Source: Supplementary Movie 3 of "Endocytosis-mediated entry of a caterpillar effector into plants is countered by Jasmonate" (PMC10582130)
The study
The authors work on HARP1, an effector protein from the oral secretions of the cotton bollworm caterpillar (Helicoverpa armigera). They put fluorescently tagged HARP1 on wounded plant leaves and use live confocal imaging to study whether and how it gets into plant cells.

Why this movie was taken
It is part of the basic description of where the tagged protein is found in leaf tissue. Wounded Arabidopsis leaves were incubated with purified V-HARP1 (HARP1 with the yellow fluorescent protein Venus at its N-terminus; shown in green), washed, and stained with FM4-64 (red), a dye that labels the plasma membrane and traces internalized endosomes. Yellow or orange is where green and red overlap. Single merged view; the methods say time series were taken at a fixed focal layer. A yellow square marks a region; its purpose is not explained. The printed clock runs from 0 to 12 s over 26 frames (about 0.5 s apart). Scale bar 5 µm.

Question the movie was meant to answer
Where is the V-HARP1 signal relative to the FM4-64 signal, and what does each do over time?

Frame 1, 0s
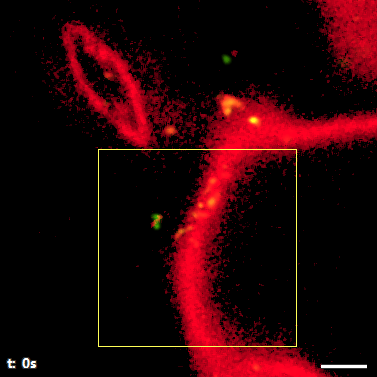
This is leaf tissue, probably epidermis, where neighbouring cells press together along shared walls. FM4-64 inserts into each cell's plasma membrane and enters as that membrane is internalized, so it marks both the cell boundary and endosomes derived from it. The two membranes and the wall between them merge here into one thick band. The dark interiors are probably mostly vacuole, which would confine vesicle traffic to a thin layer of cytoplasm at the cell edge. The tapered closed outline beside the junction, about 15 µm long, may belong to a stoma, as a guard cell or the rim of its pore.

HARP1 comes from caterpillar saliva and was applied from outside at a wound, so the experiment asks whether it stays at the surface or enters with endocytic membrane.

At the start, V-HARP1 is concentrated in discrete puncta rather than spread evenly along the membrane. Several overlap FM4-64 along the curved boundary and a bright one sits at the cell junction. Another, between the junction and the closed outline, coincides with its own FM4-64 spot in a faint FM4-64 haze, perhaps membrane cut at a glancing angle. Two bodies lie in the dark space; the one inside the square carries some FM4-64, as an endosome would, while the other has a separate FM4-64 spot beside it. If the channels were recorded in turn, movement could cause such offsets. One frame cannot separate internalized cargo from protein clumped on the surface, nor show direction of travel.

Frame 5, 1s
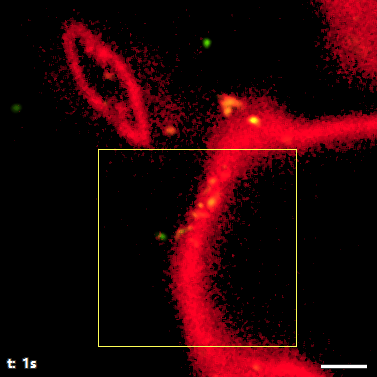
V-HARP1 sits in two populations that behave differently. Puncta along the shared cell boundary and near the junction hold their places, and so does the isolated one beside the closed outline, as expected for protein clustered on the membrane or wall, or for docked compartments. The bodies in the dark space keep moving: the one above the junction wanders almost 3 µm, while the one in the square shifts nearly 2 µm, dims and brightens again, probably crossing the focal plane. A third mobile V-HARP1 body comes into view beyond the closed outline.

Faint FM4-64 flickers beside both original bodies and changes side. Near the upper body it tends to lie where V-HARP1 appears next, suggesting one moving endosome-like carrier blurred by channel delay, though FM4-64 is barely visible there now.

Plant endosomes stream at average speeds of about 1.2 to 3.4 µm/s (PMC4860783), so active transport could give steps of this size, but the crooked paths also fit diffusion in fluid. My earlier confinement to the cell edge looks too strict: these bodies could occupy cytoplasmic strands, surface cytoplasm, vacuole or outside fluid.

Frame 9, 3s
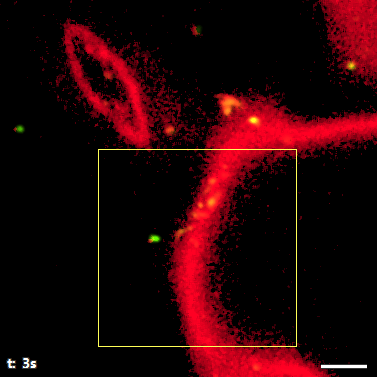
The mobile V-HARP1 bodies keep wandering, and repeated pairing with FM4-64 strengthens the case that they are membrane-bound carriers. The body in the square swings toward the cell boundary, then back out without joining it, ending under 1 µm from where it began. As it reverses, FM4-64 mostly lies on the side V-HARP1 occupies next, as expected if one moving compartment is recorded in V-HARP1 first. The body beyond the closed outline now shows FM4-64 too, and covers most of its 2 µm shift in the last half-second.

A fourth body appears over the broad FM4-64 area, perhaps membrane cut at a glancing angle, and travels about 2 µm to its edge; its overlap there could come partly from that membrane.

Boundary puncta stay put, probably anchored or trapped. Reversals and uneven steps still fit either stop-and-go actin transport or free diffusion, and do not settle whether these bodies are inside cells.

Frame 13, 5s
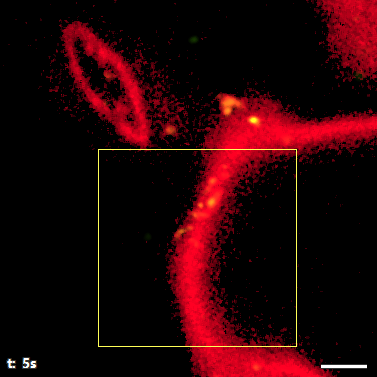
The mobile V-HARP1 bodies probably move in depth as well as sideways, taking them out of the focal layer. The one in the square loses most of its signal within half a second almost in place, then drifts about 1 µm and partly back while still faint. The body beyond the closed outline dims later and disappears, and the other two are faint by 5 s. The boundary puncta hold their brightness and position, so general bleaching or focus drift is unlikely. Quenching of Venus by an acidifying compartment could dim V-HARP1, but FM4-64 fades with it in the square, which fits departure from focus better.

The body at the edge of the broad FM4-64 area steps about 1 µm off it and shows little FM4-64 there, so its earlier overlap probably came partly from that membrane. The upper body keeps a shifting FM4-64 partner, which no longer consistently predicts its next step; that weakens my channel-delay explanation, though not the pairing itself.

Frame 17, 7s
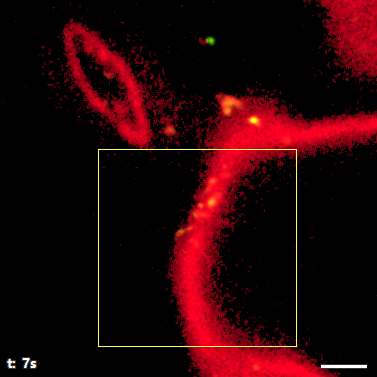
The upper V-HARP1 body probably drifts back into the focal layer. It moves almost 2 µm in the first half-second, then brightens strongly while staying within about 1 µm. Its recovery supports movement in depth and argues against irreversible loss of Venus fluorescence, although reversible quenching remains possible.

FM4-64 returns with it, first overlapping, then on changing sides, and weakens by 7 s while V-HARP1 stays bright. The overlap comes before a small step and one clear offset points toward the next, so channel delay regains some support. One carrier holding both protein and dye remains the simplest reading, but two loosely associated particles are possible.

The body in the square approaches the boundary by about 2 µm, then backs off and almost vanishes without visibly joining it. The body beside the broad FM4-64 area also disappears, probably out of focus. Boundary puncta remain fixed, with no visible exchange between the two populations. These short, reversing paths look more like diffusion than sustained directed transport.

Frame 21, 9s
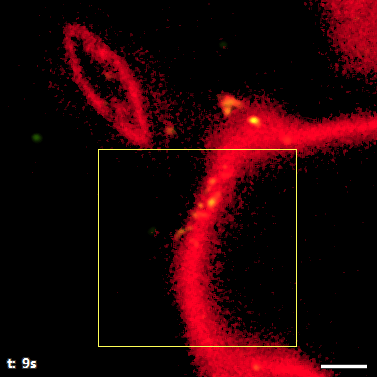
The strongest evidence yet that V-HARP1 and FM4-64 share one moving carrier comes from the upper body. For three successive half-second steps, its FM4-64 spot lies close to where V-HARP1 appears next, even as the body reverses direction, as expected if FM4-64 is recorded slightly later. Two loosely associated particles now look less likely, though this does not show whether the carrier is inside a cell.

Its V-HARP1 dims abruptly at the first step while FM4-64 remains clear, then both nearly vanish and V-HARP1 returns weakly about 2 µm away. Movement in depth between channel recordings could explain this without Venus being quenched.

The body in the square drifts about 2 µm away from the boundary and most of the way back, still faint. A V-HARP1 body reappears beyond the closed outline without clear FM4-64; it may be the earlier one returning to focus. Boundary puncta remain fixed, and none visibly releases or receives a mobile body.

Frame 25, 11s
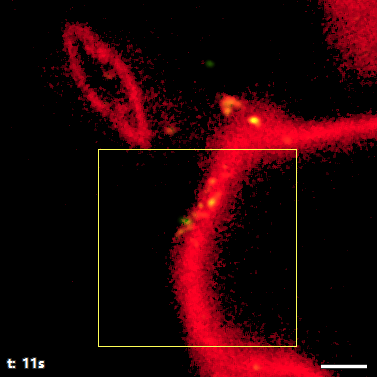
The mobile V-HARP1 body in the square makes its closest approach yet to the cell boundary. It moves almost 4 µm inward over 2 s, brightening strongly as it probably enters focus, and ends against the boundary beside fixed puncta, suddenly dimmer. FM4-64 there belongs largely to the boundary itself, so overlap at the contact says little about the body. Docking, fusion or a passing encounter are all possible; one contact cannot show delivery or uptake, and dimming may again mean movement in depth.

On the way, the body looks stretched, first along the boundary and then toward it, before becoming compact. Motion during recording probably smears one carrier, though a flexible tubule is possible. Faint FM4-64 on its leading side falls near V-HARP1's next position, extending the shared-carrier evidence in this body. The steadier approach fits directed transport better than its earlier reversals, but a short diffusive run could look the same.

Another V-HARP1 body brightens briefly over the lower stretch of boundary at about 10 to 11 s and is gone by now; fainter ones flickered there at about 2, 4 and 9 s, so at least one mobile body visits that stretch too. The upper body vanishes, then returns about 2.5 µm away; the body beyond the closed outline fades out. Established boundary puncta remain anchored.

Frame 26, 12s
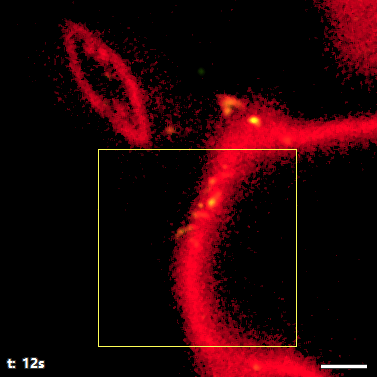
The V-HARP1 body that reached the cell boundary in the square loses its sharp outline within half a second. What remains is a faint, spread-out V-HARP1 haze about 1 µm further along the boundary beside the fixed puncta, holding roughly a fifth of the signal seen at contact; no new sharp punctum forms. The body moving out of the focal layer while still close to the boundary fits this best. Fusion followed by dispersal of V-HARP1, or quenching, could look similar, and because the movie ends here it does not show whether the carrier stays, leaves or delivers its cargo.

The upper body moves a little over 1 µm and dims, with no clear FM4-64 now. The faint FM4-64 beside it earlier lay roughly on the side it moved toward, so it adds only weak support for a shared carrier.

Boundary and junction puncta have kept their places throughout, many overlapping FM4-64. The movie therefore supports V-HARP1 in anchored, membrane-associated clusters and in mobile, probably endosome-like carriers, but it captures no internalization event and does not establish that the mobile bodies are inside cells.

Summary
HARP1, applied from outside to wounded tissue, occupies two populations during this 12 s. Fixed V-HARP1 puncta sit along part of the cell boundary, at the junction and singly beside the closed outline, many overlapping FM4-64, and keep their places from 0 to 12 s, as expected for clusters held at the membrane or wall, or docked compartments. At least four mobile V-HARP1 bodies appear away from the boundary or at the edge of the broad FM4-64 area, wander by 1 to 3 µm within a second or so and often pair with FM4-64; another shows briefly over the lower boundary, brightest near 10 s. They fade and reappear, most likely by leaving the focal layer: the upper body dims by 5 s, brightens by 7 s and is faint at 9 s. Around 11 s the body in the square reaches the boundary; half a second later only a faint haze remains about 1 µm along it, with no new sharp punctum. The cell outlines marked by FM4-64 stay in place. Membrane-bound carriers are the simplest reading of the mobile bodies, but no uptake, fusion or release is seen.

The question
The movie answers this partly. V-HARP1 overlaps FM4-64 at fixed boundary puncta in every frame, but the boundary's own FM4-64 is so strong there that local enrichment is hard to read; the isolated fixed punctum, which coincides with its own FM4-64 spot throughout, is clearer. Mobile bodies carry or adjoin FM4-64 at 0 s (square), 3 s (square and the body beyond the closed outline) and 7 s (upper body). In moving bodies the signals are often offset: for the upper and square bodies FM4-64 lies on average about as close to V-HARP1's next position (0.5 to 0.7 µm) as to its present one, and about twice as far from its previous one. A second movie of the same kind shows a similar pattern, as expected for one moving carrier recorded in V-HARP1 first. Fixed puncta stay put while mobile bodies wander and change focus, and the bulk FM4-64 boundary hardly changes. The pairing supports endosome-like carriers, but the movie does not show entry, or prove that these bodies are inside cells.

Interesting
First, the mobile bodies move like small particles in watery fluid. The upper and square bodies step about 0.9 µm per half-second on average, up to 2 µm, with no detectable persistence of direction. Over the first 2 s of lag this implies a diffusion coefficient near 0.5 to 0.6 µm²/s, roughly that of a three-quarter-micrometre particle in water. They might lie in vacuole or outside fluid rather than crowded cytoplasm. Speed alone does not decide, since plant endosomes stream at averages of about 1.2 to 3.4 µm/s (PMC4860783). My confidence is moderate; faster 3D tracking, tonoplast and vacuole-lumen markers, and actin or myosin inhibitors would test it.

Second, the clear mobile bodies lie on the outer side of the curved boundary or, briefly, over its lower stretch, and none is seen in the dark space it encloses. Uneven access from the wound, or a damaged or open compartment, could explain this. My confidence is low in one focal plane; z-stacks with a viability dye and more wounds would help.

Third, fixed puncta crowd one stretch of boundary and the junction, leaving most of the lower stretch nearly bare. They could mark binding sites, plasmodesmata or wall-trapped aggregates. The pattern is clear, its cause a guess; callose staining, Venus alone and photobleaching recovery would help separate these.

